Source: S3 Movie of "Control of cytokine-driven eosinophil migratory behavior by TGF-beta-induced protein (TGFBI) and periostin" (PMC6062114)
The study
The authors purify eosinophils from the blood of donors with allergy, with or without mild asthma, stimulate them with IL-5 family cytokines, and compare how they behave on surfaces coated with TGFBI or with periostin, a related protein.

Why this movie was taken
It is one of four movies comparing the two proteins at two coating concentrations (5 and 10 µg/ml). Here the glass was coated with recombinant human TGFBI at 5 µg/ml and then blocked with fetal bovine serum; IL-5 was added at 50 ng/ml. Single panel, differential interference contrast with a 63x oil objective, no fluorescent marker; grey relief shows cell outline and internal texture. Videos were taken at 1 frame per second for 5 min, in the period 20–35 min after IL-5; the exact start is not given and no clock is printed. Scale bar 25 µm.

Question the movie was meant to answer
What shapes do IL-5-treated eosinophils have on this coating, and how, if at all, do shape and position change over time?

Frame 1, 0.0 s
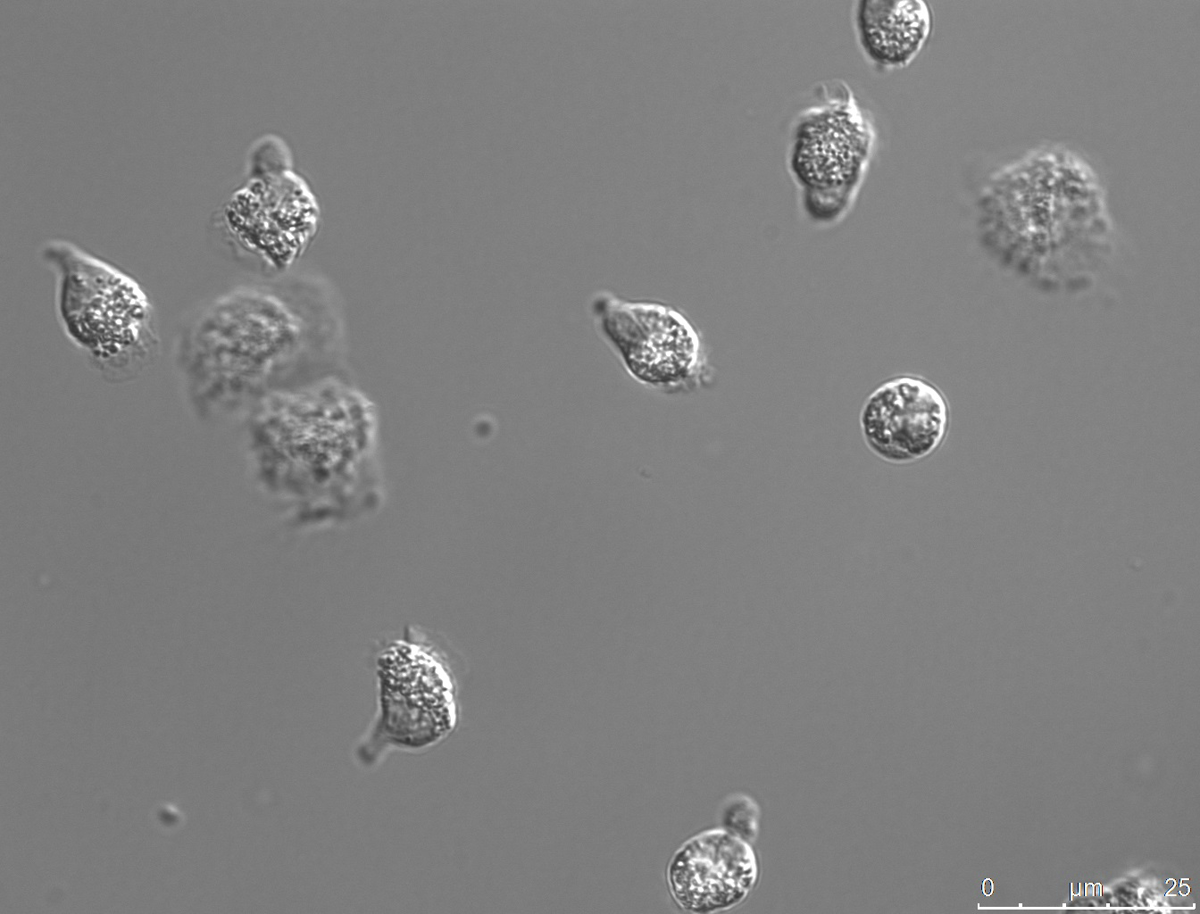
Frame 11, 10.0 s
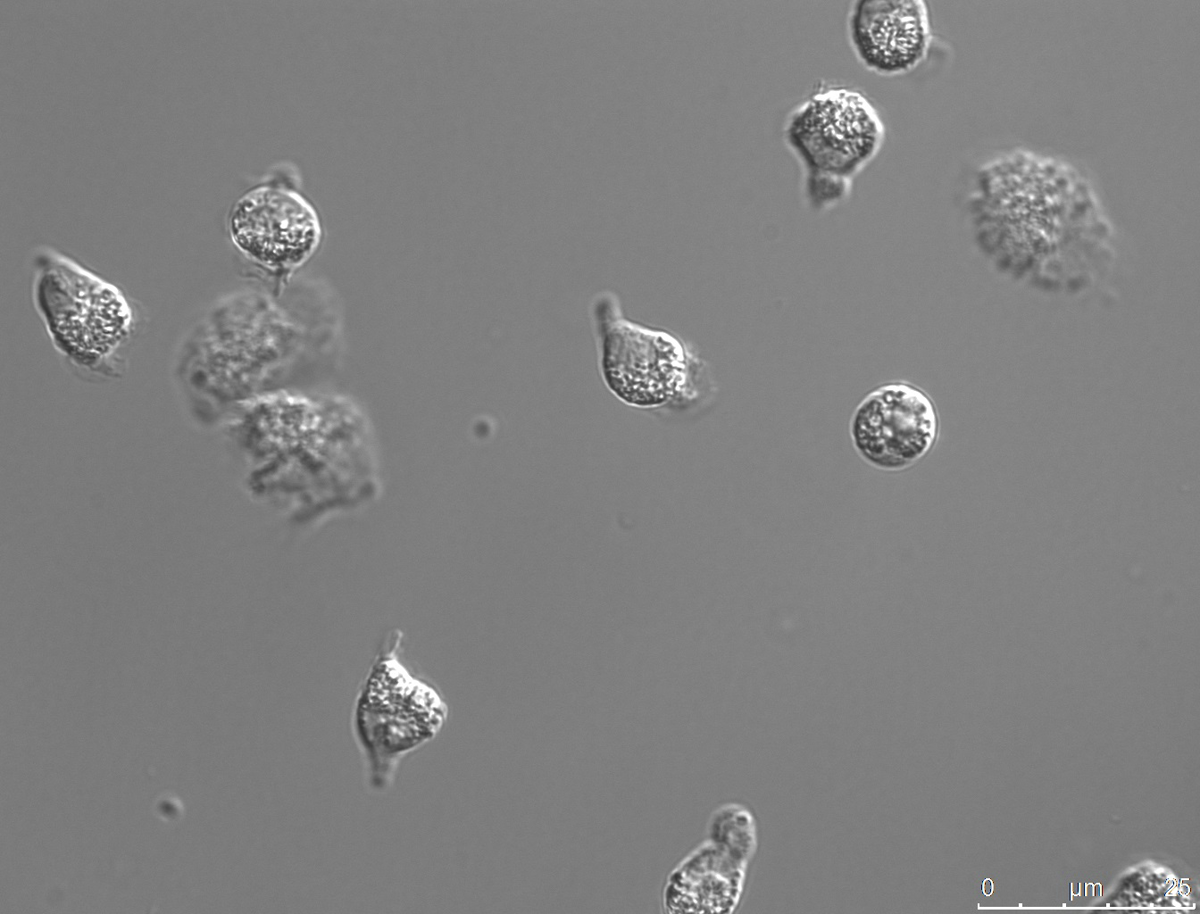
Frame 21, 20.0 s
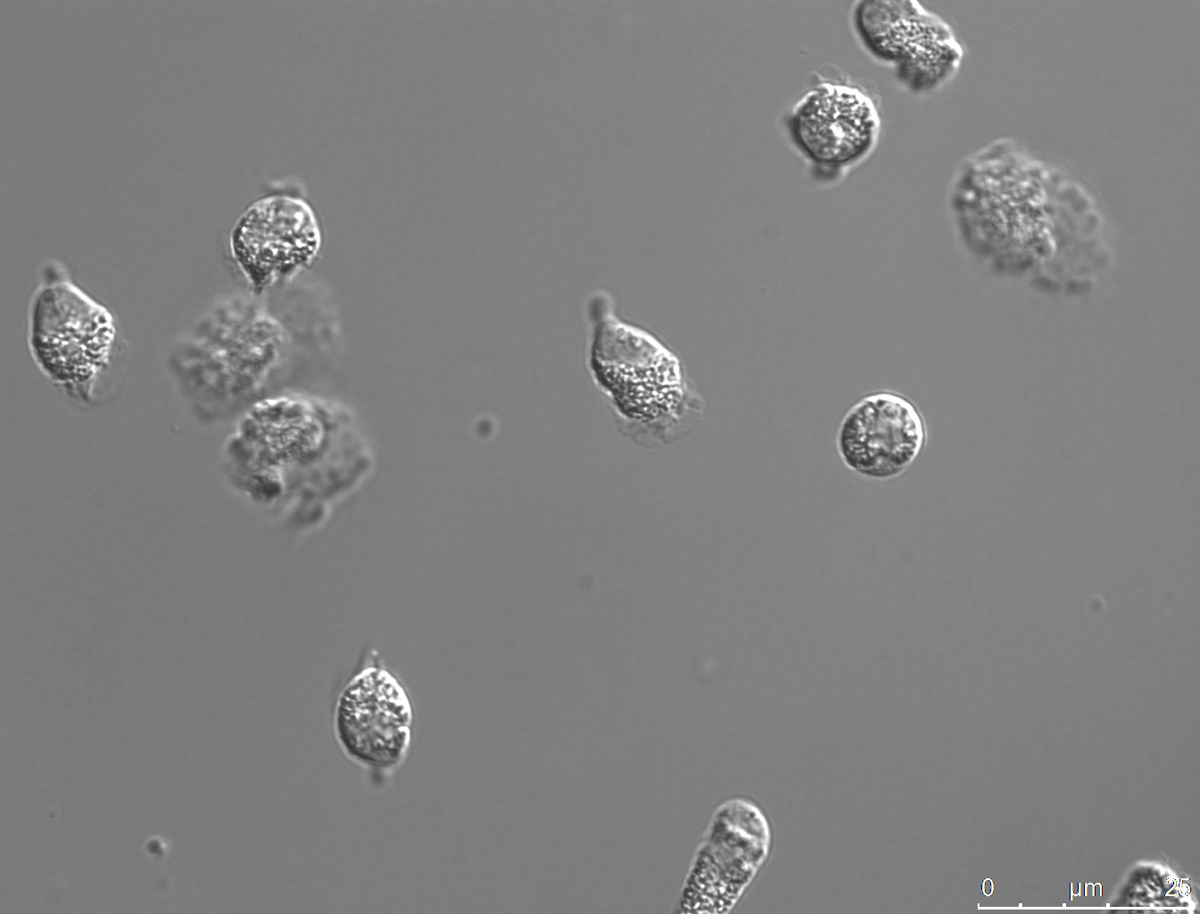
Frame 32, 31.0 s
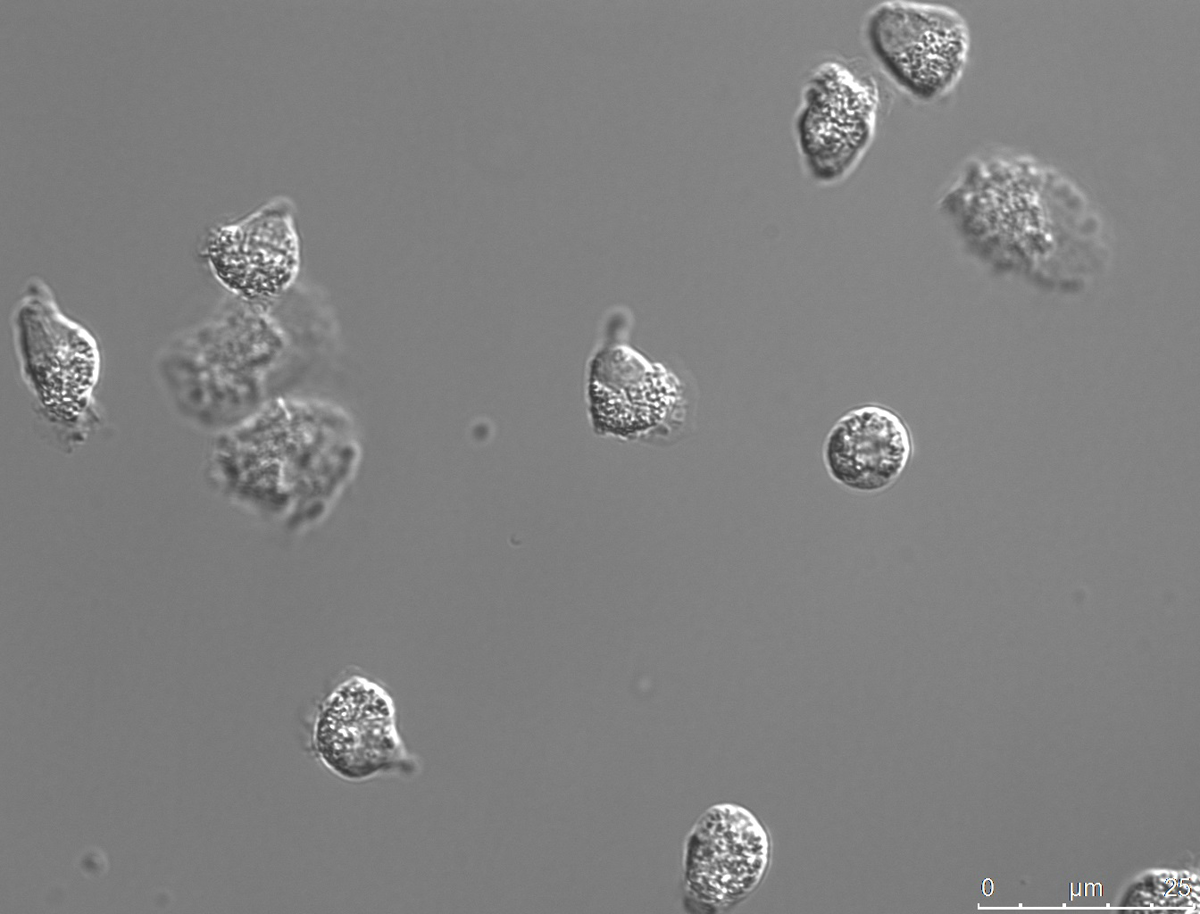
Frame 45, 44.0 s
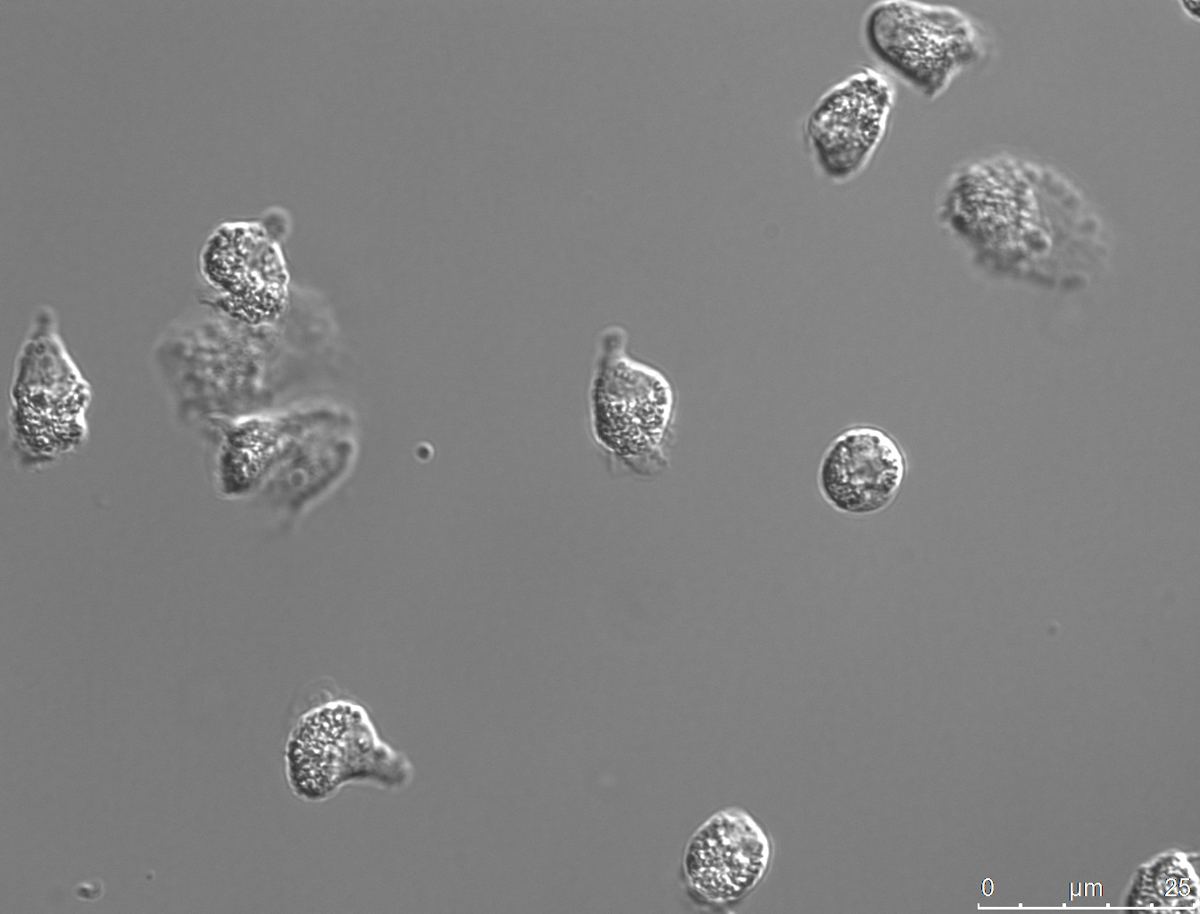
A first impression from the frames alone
One eosinophil travels about 17 µm against the drift, with its narrow end trailing away from its own direction of travel. Seen: this cell moves steadily opposite to the round cell, reaching the edge by about 147 s and leaving the field by about 182 s. It carries a broad or veiled front and a tapered or knobbed rear during much of this. Passive drift cannot explain it. From other work, some leukocytes crawl upstream on integrin ligands under flow, with the integrin used affecting direction. Whether this cell senses flow or simply chose this axis is a guess. It is the best evidence here for active crawling on this surface, with no drift subtraction needed.

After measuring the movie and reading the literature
One eosinophil crawls against the drifting fluid
One human eosinophil on TGFBI-coated glass moved about 18 µm up the field with its narrow end behind, while particles and a round cell around it drifted the other way; it looks like ordinary eosinophil crawling that happened to point upstream, not flow sensing.

Eosinophils given IL-5 become acorn-shaped: ruffles in front, granules behind them, nucleus and a tapered tail at the rear. Here the medium drifts down and left, carrying debris and a round, unactivated cell. One acorn cell near the upper edge goes the other way.

The test that could have refuted this was whether particles nearby move with the cell. They do not. In the right-hand part of the field, 39 of 42 particle tracklets ran downward, including the two nearest the cell; shuffling the frames gave none. Streak maps agree. Three tracklets ran up, one weakly, within 20 µm of the cell, so a small local eddy is not strictly excluded. The round cell moved 39 µm down and left, slowing.

The cell's centroid rose 10.5 µm in 90 s before the edge cut it, and about 18 µm by the time its middle left the field. It was not steady: 8 µm/min, a stall beside a neighbour, then 11 µm/min. Granules led in 31 of 31 sampled frames and the narrow end trailed in 25. Active crawling is the best explanation. Grip on the glass is inferred; the contact plane is out of focus.

Whether it sensed flow is untested, and the counts are against it. Of 24 scored moving cells in three movies, 19 went broadly with the passive reference, 2 across and 3 against: this cell, one clear cell in S4 and one weak track. In S1, 0 of 12 went against. As drift may carry cells, this does not show a downstream preference. I estimate the stress at under 0.001 dyn/cm², against 8 in T-cell experiments. Nor is shape a reliable guide to travel everywhere: granules led in 13 of 13 tracks in S1 but 8 of 14 in S4 and 2 of 5 other non-round tracks here.

The source paper describes persistent acorn crawling with a trailing tail (Fig 3) and αMβ2-dependent adhesion to TGFBI (Fig 1), without mention of drift or direction in what I read. Perfused human eosinophils were reported to move without direction relative to flow. Upstream crawling by LFA-1 is known in other leukocytes.

So one cell truly moved against the drift, which is good evidence that crawling on this coating is real, but it is ordinary eosinophil behaviour. A practical caution follows: uncorrected speeds from these movies can mix crawling with drift.

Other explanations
1. Local back-eddy or return flow at another height: about 3%. For: particle heights unknown; 3 of 42 tracklets go up, one within 169 px. Against: 39 of 42 go down, including the two nearest; the cell stalls and resumes; its polarity matches its travel.
2. Stage drift: <1%. Objects move in opposite directions in the same frames.
3. Flow-guided upstream crawling through integrins: about 3%. For: adhesion to TGFBI uses αMβ2 (Fig 1B) and LFA-1 supports upstream crawling in other cells. Against: only 3 of 24 cells upstream, very weak stress, and in neutrophils Mac-1 engagement goes with downstream movement.
4. Contact with the neighbour: may explain the stall; it did not set the direction, as the cell was already heading up. About 5% as a contributor to direction.
5. Narrow end as a drag-stretched tether: a tether would be upstream of the body; the target's narrow end is downstream. Drag on a detached rear could still help it point that way; not excluded.

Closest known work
PMC6062114 (opened, source): same cells and coating, acorn crawling with trailing tail; no drift or direction.
PMC4611147 (opened, passages): perfused human eosinophils migrate more, with no direction relative to flow. Agrees with the best reading; differs in imposed flow and in focus on eotaxin and α4 integrins.
PMC10651737 (opened, passages): review; T cells, marginal-zone B cells and stem/progenitor cells go upstream by LFA-1 on ICAM-1, neutrophils only with Mac-1 blocked; wind-vane uropod. No eosinophil case in the passages returned.
Abstracts only: PMC7910834 (IL-5 polarisation), PMC10503216 and PMC6527389 (upstream neutrophils, T cells), PMC7829934 (shear and eosinophil calcium).
Left as new: only that one such cell on TGFBI moved against drift, an anecdote rather than a finding.

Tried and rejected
First particle linkers followed ruffles or gave too few tracks; cross-correlation was dominated by zero lag and cell residue, with the near-target peak down-left at the edge of the search range in frames 0-150. A strict linear linker found 0 tracklets; a looser one found 42 against 0 in shuffled controls. At its lower threshold (0.35) detections rose to 53 per frame, tracklets pointed in many directions and the control output was cut off, so that setting is not used. Streaks in S1, S2, S4 were too mixed for a flow vector, so the S1 reference is a fragment and the S4 reference a round cell, neither certainly passive. The near neighbour in this movie was not scored (edge and merging). Shape skew fails on rounded cells.

